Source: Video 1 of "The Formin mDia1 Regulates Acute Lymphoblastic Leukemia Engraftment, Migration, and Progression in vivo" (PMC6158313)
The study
The authors use a mouse Bcr-Abl pre-B acute lymphoblastic leukaemia (B-ALL) line, with or without shRNA knock-down of the formin mDia1, a regulator of the actin cytoskeleton, and test what mDia1 does in leukaemia cell migration and spread.

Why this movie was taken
It is the control example (non-silencing shRNA) from a flow-chamber assay. B-ALL cells were flowed over a monolayer of bEnd.3 mouse endothelial cells pretreated with TNF and the chemokine CXCL12, then kept under a shear flow of 2 dyne/cm2. Left: phase contrast. Middle: ZsGreen fluorescence, shown in grey, which marks only the B-ALL cells. Right: overlay, ZsGreen in green. In phase contrast, a leukaemia cell above the monolayer has a white halo; the authors use its presence or loss to judge the cell's position relative to the endothelium. Spinning-disk microscope, 20X objective; about 24 s between frames, printed clock from about 0:06 to 11:33 (min:s). Scale bar 10 µm.

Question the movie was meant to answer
How does a control leukaemia cell behave on the endothelial monolayer under flow, and does its position relative to that layer change, as judged by its shape and phase halo?

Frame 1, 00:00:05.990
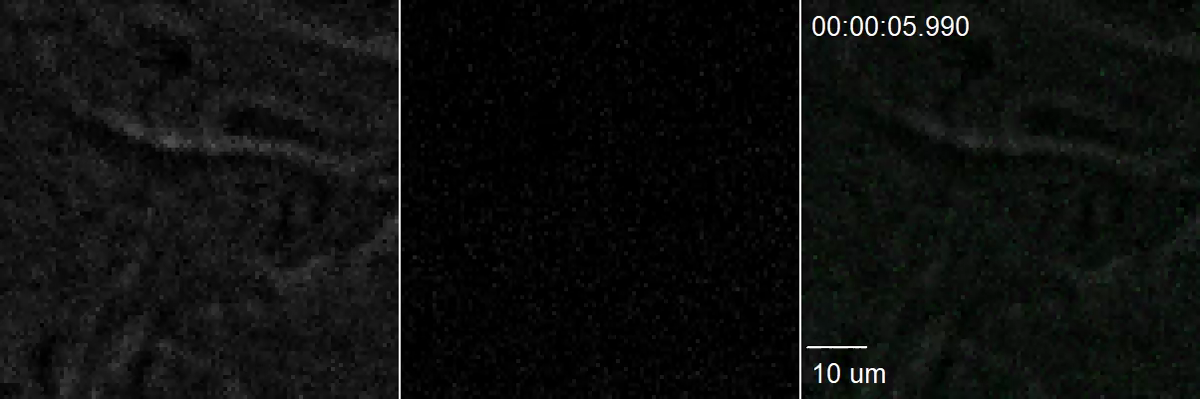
The system is a model vessel wall waiting for a leukaemia cell. bEnd.3 endothelial cells form a flat sheet under flowing medium. TNF typically makes such cells display adhesion molecules such as VCAM-1 and ICAM-1, while CXCL12 held on their surface can signal through CXCR4 on B-lineage cells. In other leukocytes, this chemokine signal switches integrins such as VLA-4 and LFA-1 to high affinity, so that a cell arrests against shear, then polarises, crawls and may squeeze through or between endothelial cells. Each of those later steps needs actin remodelling. mDia1 nucleates and elongates unbranched actin filaments, and this control cell line keeps it, so the movie should show how B-ALL cells behave with the formin present.

At this moment the endothelium is bare in this field. The ZsGreen channel holds only background noise, so no labelled B-ALL cell is attached here, and no rounded, haloed body sits on the sheet in phase contrast. The endothelial cells appear thin and spread, with low-contrast surfaces crossed by long curved ridges that are probably cell margins or overlapping edges; without a junction marker, this can't be settled. Adhesion molecules and chemokine are not visible, so the activated state of the layer is taken from the pretreatment.

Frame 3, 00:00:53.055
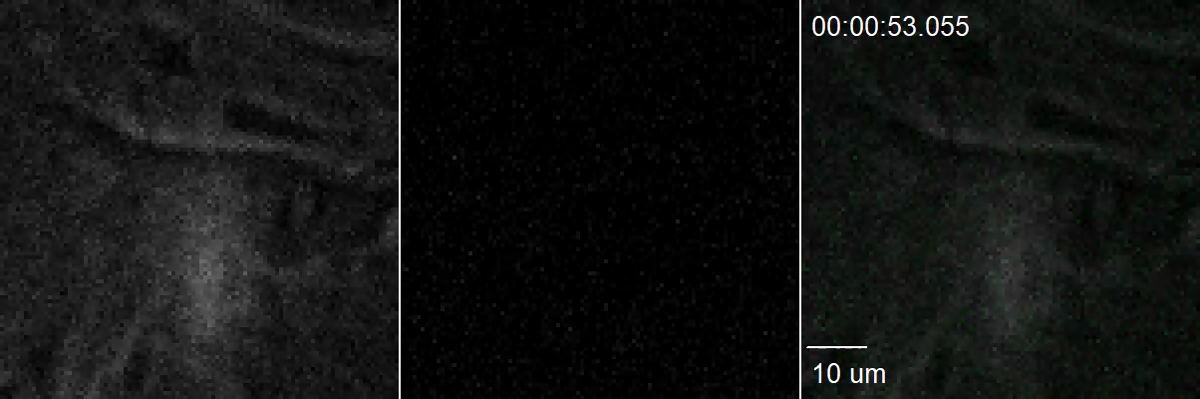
The endothelium still holds no leukaemia cell, but something has probably just passed over it in the stream. The sheet's ridges keep their places for 47 s, so the endothelial cells neither retract nor rearrange noticeably. Only in the last frame does a soft, elongated haze, about 30 µm long, lie over the sheet in phase contrast, with no sharp outline or halo.

The haze is probably a floating cell above the focal plane, perhaps smeared by flow. At 2 dyne/cm2, a cell that has not bonded should travel hundreds of µm per second or faster near the wall, crossing this field in a fraction of a second. Arrest would require adhesion bonds to form during that brief contact. ZsGreen shows no matching signal, so its identity stays open: a B-ALL cell could be out of the confocal plane or gone before the fluorescence exposure, but debris or uneven illumination is also possible. Capture has not been shown.

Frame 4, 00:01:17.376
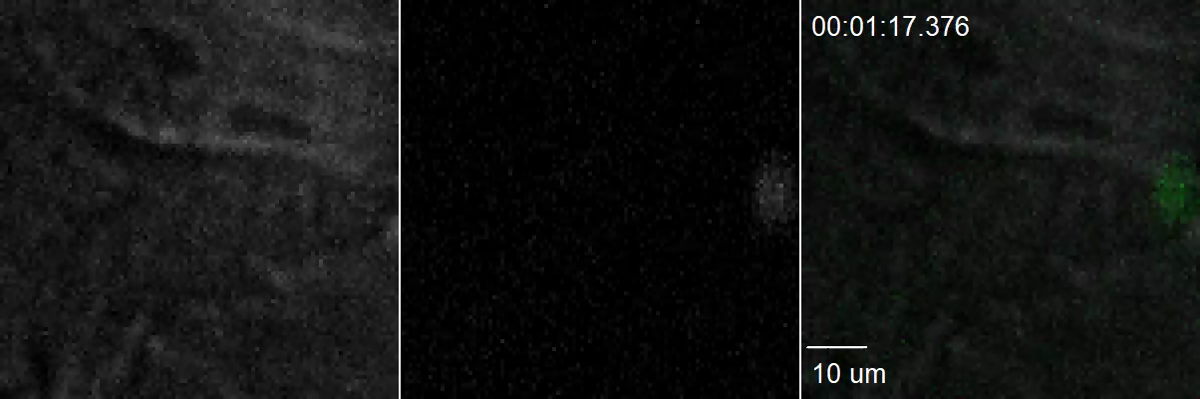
The first B-ALL cell appears over this stretch of endothelium, but it is as likely to be passing or loosely tethered as arrested. Its ZsGreen-positive body is cut off by the edge of the field, dim and soft-edged, as expected for a cell above the focal plane. It is about 12 µm long along the same axis as the earlier haze and at least 7-8 µm across, so it may be slightly drawn out by motion. Integrins such as VLA-4 binding VCAM-1 could be slowing it, but one frame cannot show a lasting bond, and a short exposure could also catch a slowly moving cell as a compact shape.

In phase contrast no halo sits beside the ZsGreen body. Instead, a new broad haze lies over the neighbouring endothelium and ends near it. The cell may have moved along the flow between the phase and fluorescence exposures, or a second cell may be floating overhead. The earlier haze has vanished without leaving a cell there, which fits something passing in the stream, and the endothelial ridges are essentially unchanged.

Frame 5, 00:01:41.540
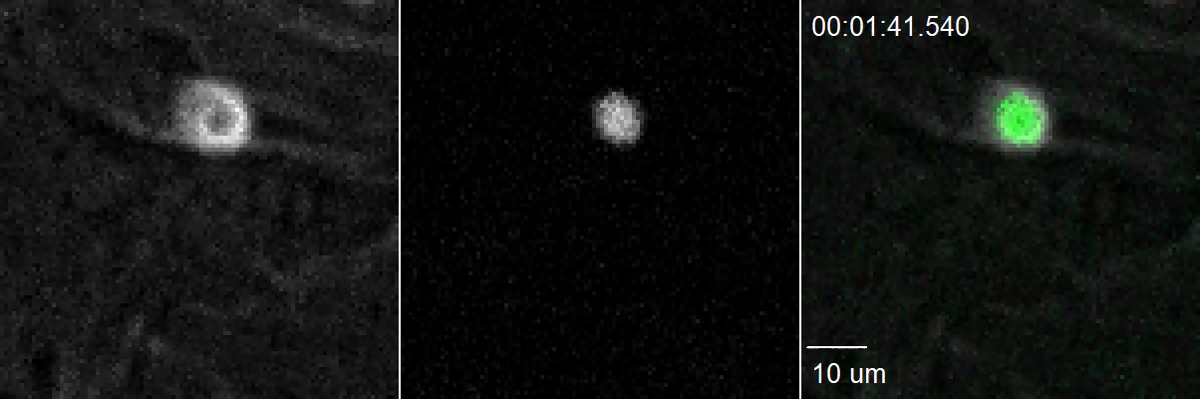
A B-ALL cell now sits on the luminal side of the endothelium. Its ZsGreen body is compact, nearly round and about 8-9 µm across, and a bright phase halo surrounds it, so by the authors' criterion it lies above the sheet. ZsGreen and halo coincide, unlike in the previous frame, so the cell held its place through both exposures. This suggests adhesion bonds are resisting the shear, but one frame does not show how long they will hold.

The cell seen at the edge is gone, and the present one is probably a new arrival. To be the same cell it would have had to move nearly 30 µm in 24 s, several times faster than typical lymphocyte crawling, and mostly across the axis of the earlier elongated haze. If that axis marks the flow, rolling or being swept along would not carry a cell sideways like this. ZsGreen is also much brighter and crisper than in the earlier body, because this cell lies closer to the focal plane or simply carries more reporter.

The cell rests beside a long endothelial ridge, possibly a cell margin. A faint phase-bright extension on one side may be a first protrusion or just halo; the ZsGreen body shows no clear polarity or spreading.

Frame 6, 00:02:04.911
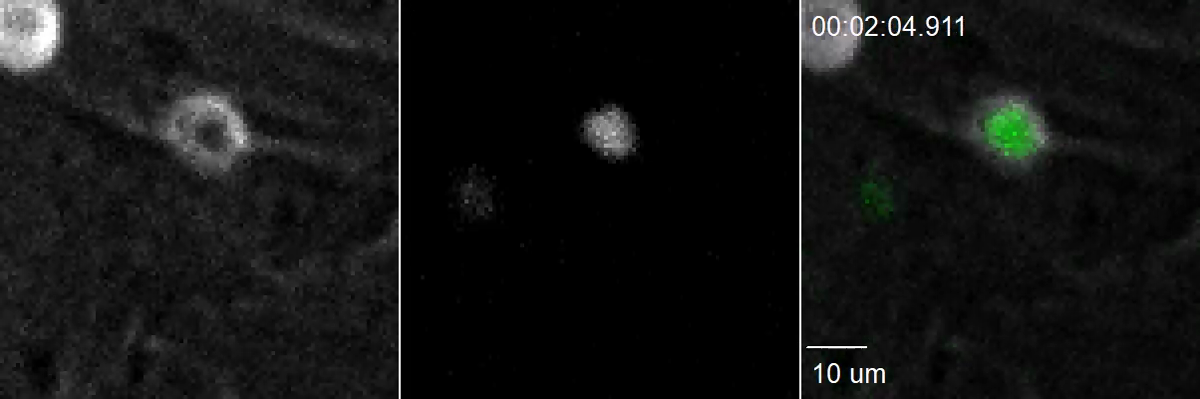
The B-ALL cell has arrested and is probably starting to spread and crawl. It has held on against shear for 23 s, shifting only about 2.5-3 µm (roughly 7 µm/min), a pace typical of crawling lymphocytes, although slow sliding is possible. Its outline has changed from a smooth ring to a broader, angular one, with a small point along the endothelial ridge, and the ZsGreen body is slightly oval. This fits chemokine-triggered integrin adhesion followed by actin-driven protrusion, with mDia1 possibly contributing; none of these molecules is visible here. The halo is dimmer and uneven but still surrounds the cell, so it remains on the luminal side, perhaps flatter.

A second, round phase-bright body, probably another leukaemia cell, appears at the corner with no ZsGreen beneath it, while a dim ZsGreen-positive patch lies about 28 µm away with no phase partner. One loosely bound cell moving between the two exposures would explain both; two separate objects could too.

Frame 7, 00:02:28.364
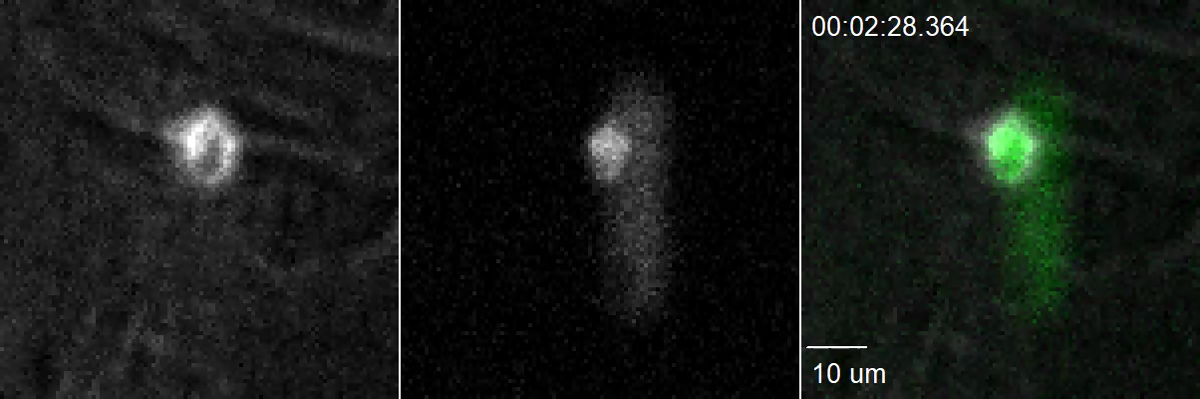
The arrested B-ALL cell holds on while another leukaemia cell passes it without staying. Its ZsGreen body shifts only about 3 µm in 23 s (roughly 7 µm/min), again compatible with crawling or slow slipping under shear. The body is now narrower and slightly tapered, and a blunt corner still points along the endothelial ridge, suggesting active but modest shape change. Its phase halo is bright and compact again, so the cell remains luminal; the earlier dimming was not steady flattening or entry into the sheet.

The passing cell leaves a faint ZsGreen streak about 10 µm wide and 40 µm long, with no phase partner, as expected if it moved during the fluorescence exposure. The streak probably marks the flow axis, and the arrested cell's shift lies nearly parallel to it, so drag may contribute to its displacement.

The unmatched phase body and ZsGreen patch are both gone, fitting loosely bound or unattached cells rather than stable arrest.

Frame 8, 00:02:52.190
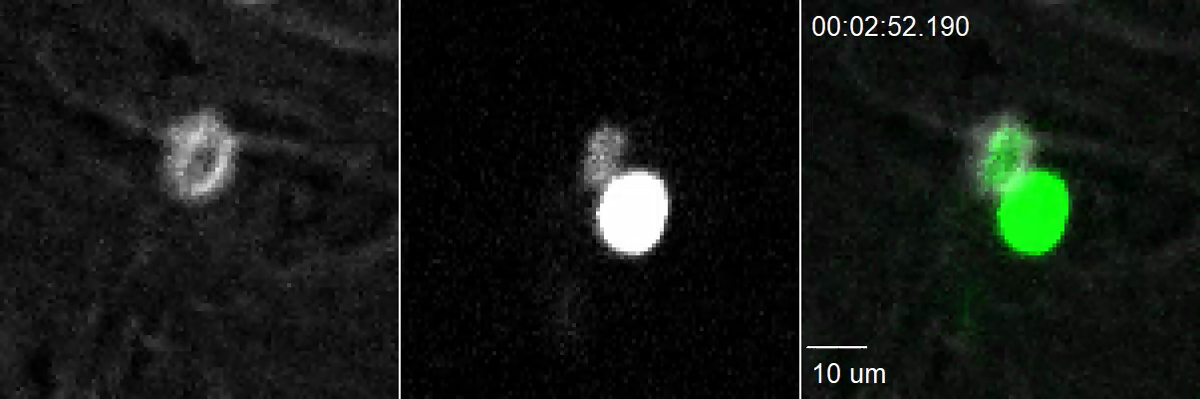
The resident B-ALL cell stays arrested and lengthens slightly, consistent with polarisation driven by actin remodelling, though shear could also stretch or tilt it. Its ZsGreen body is now a slanted oval about 7 by 11 µm, and its position shifts only 1-2 µm in 24 s (up to about 5 µm/min), slower than before. Since 1:41 its small shifts have added up to about 6 µm along the streak axis, all in the same direction, so slow slipping with the flow is still possible. The halo has opened into a ring around a darker centre, but it persists, so the cell remains luminal.

A second ZsGreen-positive body, about 12 µm across and saturated, lies against it, with no phase signal beneath. Instead, a phase-bright body is cut off at the edge of the field, a little over 30 µm away and nearly in line with the streak axis. The two are probably one very bright cell that moved along the flow between the phase and fluorescence exposures, like the unmatched pair at 2:04; two separate cells remain possible. Contact with the resident is uncertain, because the newcomer may lie at a different height. A faint streak nearby suggests further passing traffic.

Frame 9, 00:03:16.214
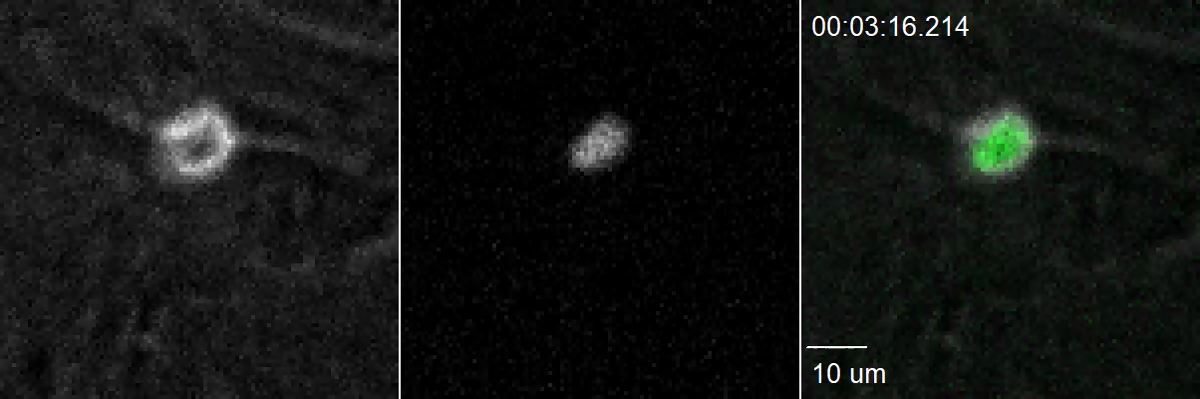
The B-ALL cell stays bound, turns and reverses its drift, which is the best evidence so far that it is crawling rather than slipping. Its ZsGreen body is still an oval, about 7-8 by 11 µm, but its long axis has swung by some 25-30° and now lies about 50° from the streaks that probably mark the flow. The cell has also moved a little over 2 µm in 24 s (roughly 6 µm/min), back along the path it had drifted until now. Steady drag cannot push a cell first one way and then the other along the flow axis, so one of the two legs ran against the shear. Active crawling, with new integrin contacts made while old ones release, would explain this; recoil or pivoting on a few adhesion bonds is the main alternative. Mouse marginal-zone B cells can migrate up shear flow through LFA-1 on ICAM-1 [PMC5741619], but the integrins used here are not imaged.

The step centres the cell on the endothelial ridge, which now emerges from both sides of it. If the ridge is a cell margin, the cell could be sampling a junction, but a bright halo still rings it, so it remains luminal.

The saturated neighbour is gone without dislodging the resident, so that newcomer never arrested stably.

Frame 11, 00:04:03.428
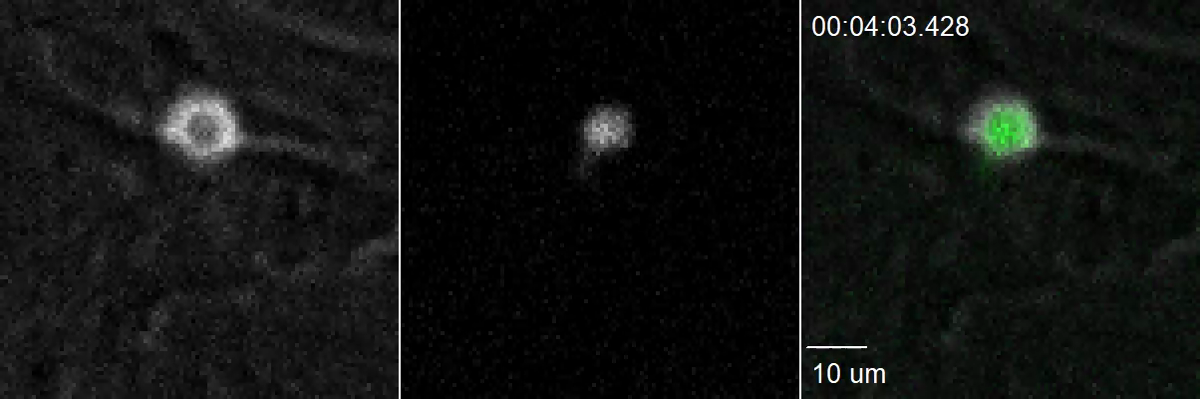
The B-ALL cell gives up its oval shape, rounding its main body while extending or leaving behind a thin process. For about 24 s it stays oval and almost in place. By 4:03 its ZsGreen body is a disc about 8 µm across, shifted 2-3 µm, with a faint tail about 5 µm long pointing away from that shift. The shift continues the reversed drift along the probable flow axis, so it again favours active movement. Cortical actomyosin contraction could have pulled the body together, but a change in the height of different parts of the cell could look similar.

The tail overlaps the place where one end of the oval lay 24 s earlier, so that end may have stayed anchored by integrins while the body drew back from it. It could be a uropod or retraction process, cytoplasm stretched by shear, or a protrusion probing the endothelium. It lacks an obvious phase halo, so it is probably thin and low, but whether it lies on or under the sheet is unresolved.

The body keeps a bright, complete halo over the endothelial ridge, so it remains luminal; no transmigration is shown.

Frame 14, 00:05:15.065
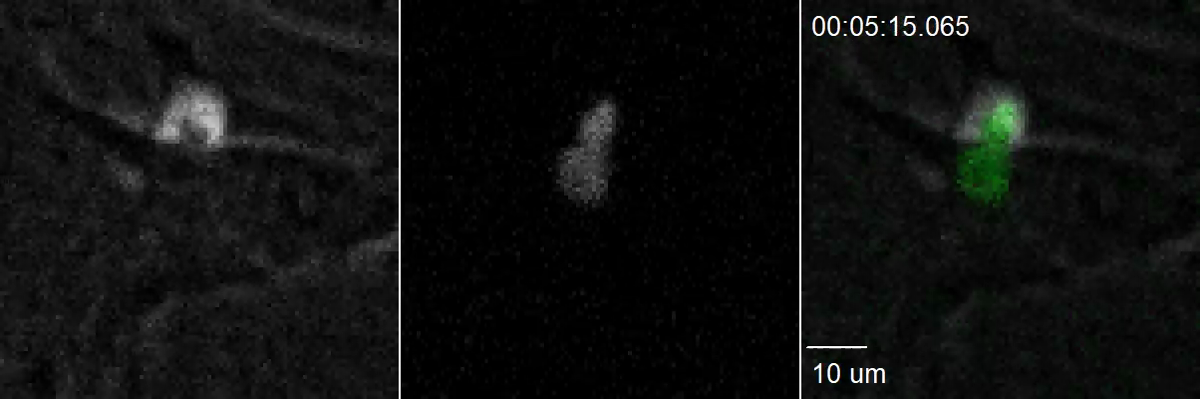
The B-ALL cell is probably transmigrating, moving its contents through a small opening from the luminal to the abluminal side of the endothelium. By 4:27 the thin process ends in a bulb joined to the body by a narrower neck, and by 5:15 this has swelled to about 8 by 10 µm, larger than the remaining upper part. That part shrinks from a disc about 8 µm across to about 5 by 8 µm, so cytoplasm is transferring, not merely stretching. The halo opens on the lobe's side by 4:51 and survives as a cap over the upper part, but is missing from the growing lobe, consistent with the lobe lying beneath the sheet; thin spreading on top is less likely given the waist.

The earlier tail now looks like a leading protrusion, not a uropod. Actin-driven protrusion in front and actomyosin squeezing behind probably drive passage, perhaps with mDia1's help. The opening lies by the ridge, but a junctional or transcellular route remains unresolved.

Farther along, a second endothelial ridge sharpens while the first stays equally distinct, so this part of the sheet may be remodelling; focus alone would be expected to affect both. At 4:51 a faint ZsGreen streak spans the whole field parallel to the earlier one, so unattached cells are still being carried past.

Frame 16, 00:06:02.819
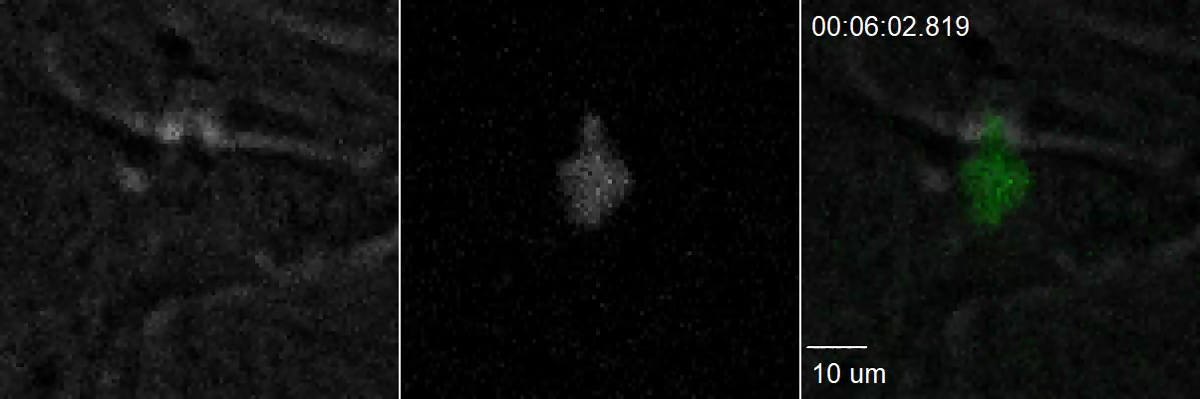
The B-ALL cell has now moved most of its body beneath the endothelium, with only a trailing stalk still in the opening. The upper part narrows to a ZsGreen-positive tail about 3 µm wide and 5 µm long, while the lobe beyond the ridge broadens from about 8 by 10 µm to 13 by 14 µm. Most of this widening comes in the first 24 s, but the front keeps advancing at about 5 µm/min.

The halo collapses from a bright cap to two dim patches flanking the tail, and the lobe is nearly invisible in phase contrast, strengthening the case for transmigration. The constriction stays beside the ridge as the cell passes it, as expected for a fixed pore. The lobe's flat, angular outline suggests actin-driven spreading between endothelium and substrate, while rear actomyosin contraction probably empties the tail. mDia1 could support either, but this control alone cannot show it. The ridge persists, so the sheet shows no gross disruption.

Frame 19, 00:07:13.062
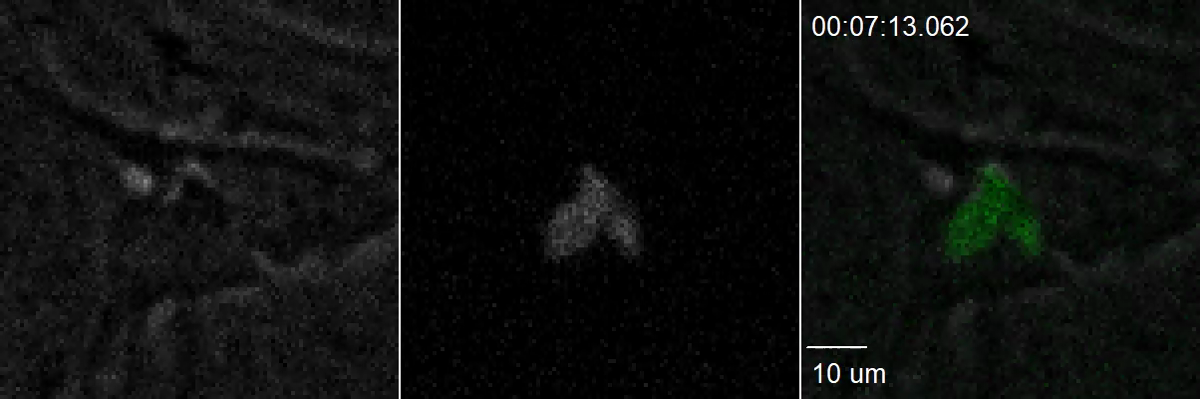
The B-ALL cell completes its passage and starts migrating beneath the endothelium. Its ZsGreen tail withdraws from the ridge, slowly at first and then faster, moving about 8-9 µm in 70 s (about 7 µm/min), probably through actomyosin contraction as rear adhesions release. The last halo patches fade by 6:49, leaving only thin phase-bright lines along the cell's rear edges. A compact phase-bright spot beside the cell carries no ZsGreen and stays near the same place, so it is not a remnant of the halo; it is probably part of the endothelium or something on it. By the authors' criterion, the whole cell is now abluminal, although this is inferred without an optical side view.

The cell does not wait for its rear to clear before choosing new directions. At 6:49, with the tail tip still within about 1 µm of the ridge, the front already has two unequal lobes, and by 7:13 the cell has spread to about 17 µm across. The notch deepens in that last step while the front barely advances, suggesting competing actin-driven protrusions, or a front dividing around an obstacle such as an endothelial adhesion site. mDia1 may contribute to the protrusions, but this isn't tested here.

The ridge again looks continuous where the tail crossed, so no lasting gap is evident; resealing itself isn't visible.

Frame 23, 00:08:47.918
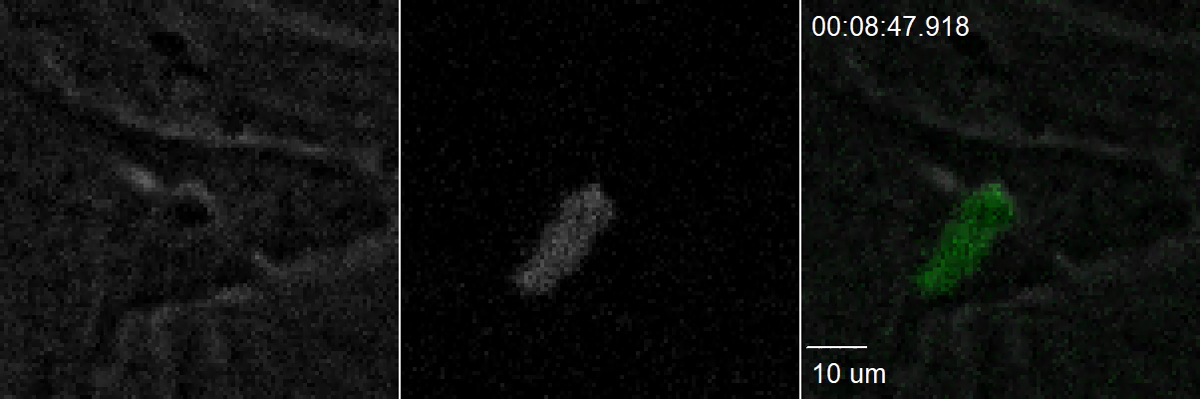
The B-ALL cell settles on one front and becomes a single elongated body beneath the endothelium. The fork first sharpens as both lobes thin, and then the smaller lobe, about 10 µm long, withdraws between 7:36 and 8:24. The larger lobe does not advance steadily meanwhile: it pauses until 8:00, then pushes out a narrow tip by nearly 4 µm in 24 s (about 9 µm/min) as the last of the smaller lobe disappears. That timing fits competition between protrusions, with actin and cytoplasm redirected to the winner as actomyosin pulls back the loser. In dendritic cells, RhoA-driven actomyosin contraction retracts losing protrusions in this way [PMC7265309]. An obstacle that split the front and was then cleared on one side remains possible. mDia1 may support the surviving front, but that is not tested here.

By 8:47 the cell measures about 8 by 22 µm. Its front has gained about 6-7 µm in 95 s (roughly 4 µm/min), while its rear has shifted only about 3 µm, so the cell stretches more than it travels. No full halo returns, only a bright arc and dark spot over the rear, probably from a thicker region there, so it remains abluminal. The front now nears a second endothelial ridge.

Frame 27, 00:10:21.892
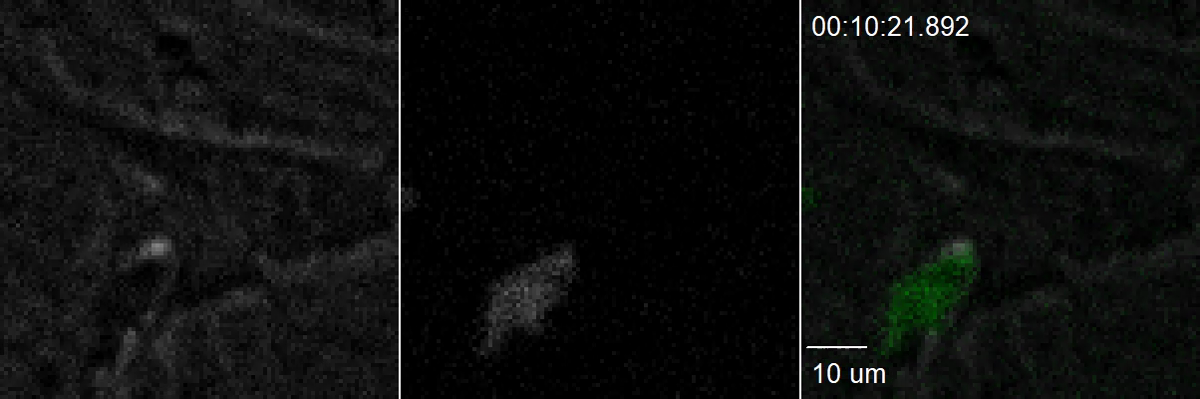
The B-ALL cell turns its stretched shape into net migration beneath the endothelium. Its rear now follows its front: in 94 s the front gains about 12 µm and the rear about 11 µm (7-8 µm/min), so the cell stays 21-23 µm long. Actin assembly ahead and actomyosin contraction behind probably drive this. The phase-bright arc travels with the rear, tightening to a spot, which fits a thick, contracted uropod pressing up on the sheet. No halo encircles the cell, so it remains abluminal.

The front meets resistance at the second endothelial ridge. From 9:34 one shoulder stalls there, while beside it a process about 3 µm wide pushes on another 5 µm. The cell may be probing a tighter gap or skirting an adhesion site, making an obstacle more plausible for the earlier fork too. The rear slows to about 1 µm in the last 24 s.

From 9:11 a small ZsGreen-positive patch persists at the field's edge for at least 70 s, so it is probably part of a second, adherent B-ALL cell. Phase contrast shows no halo beside it, so this cell could also lie beneath the sheet, but too little of it is in view to tell.

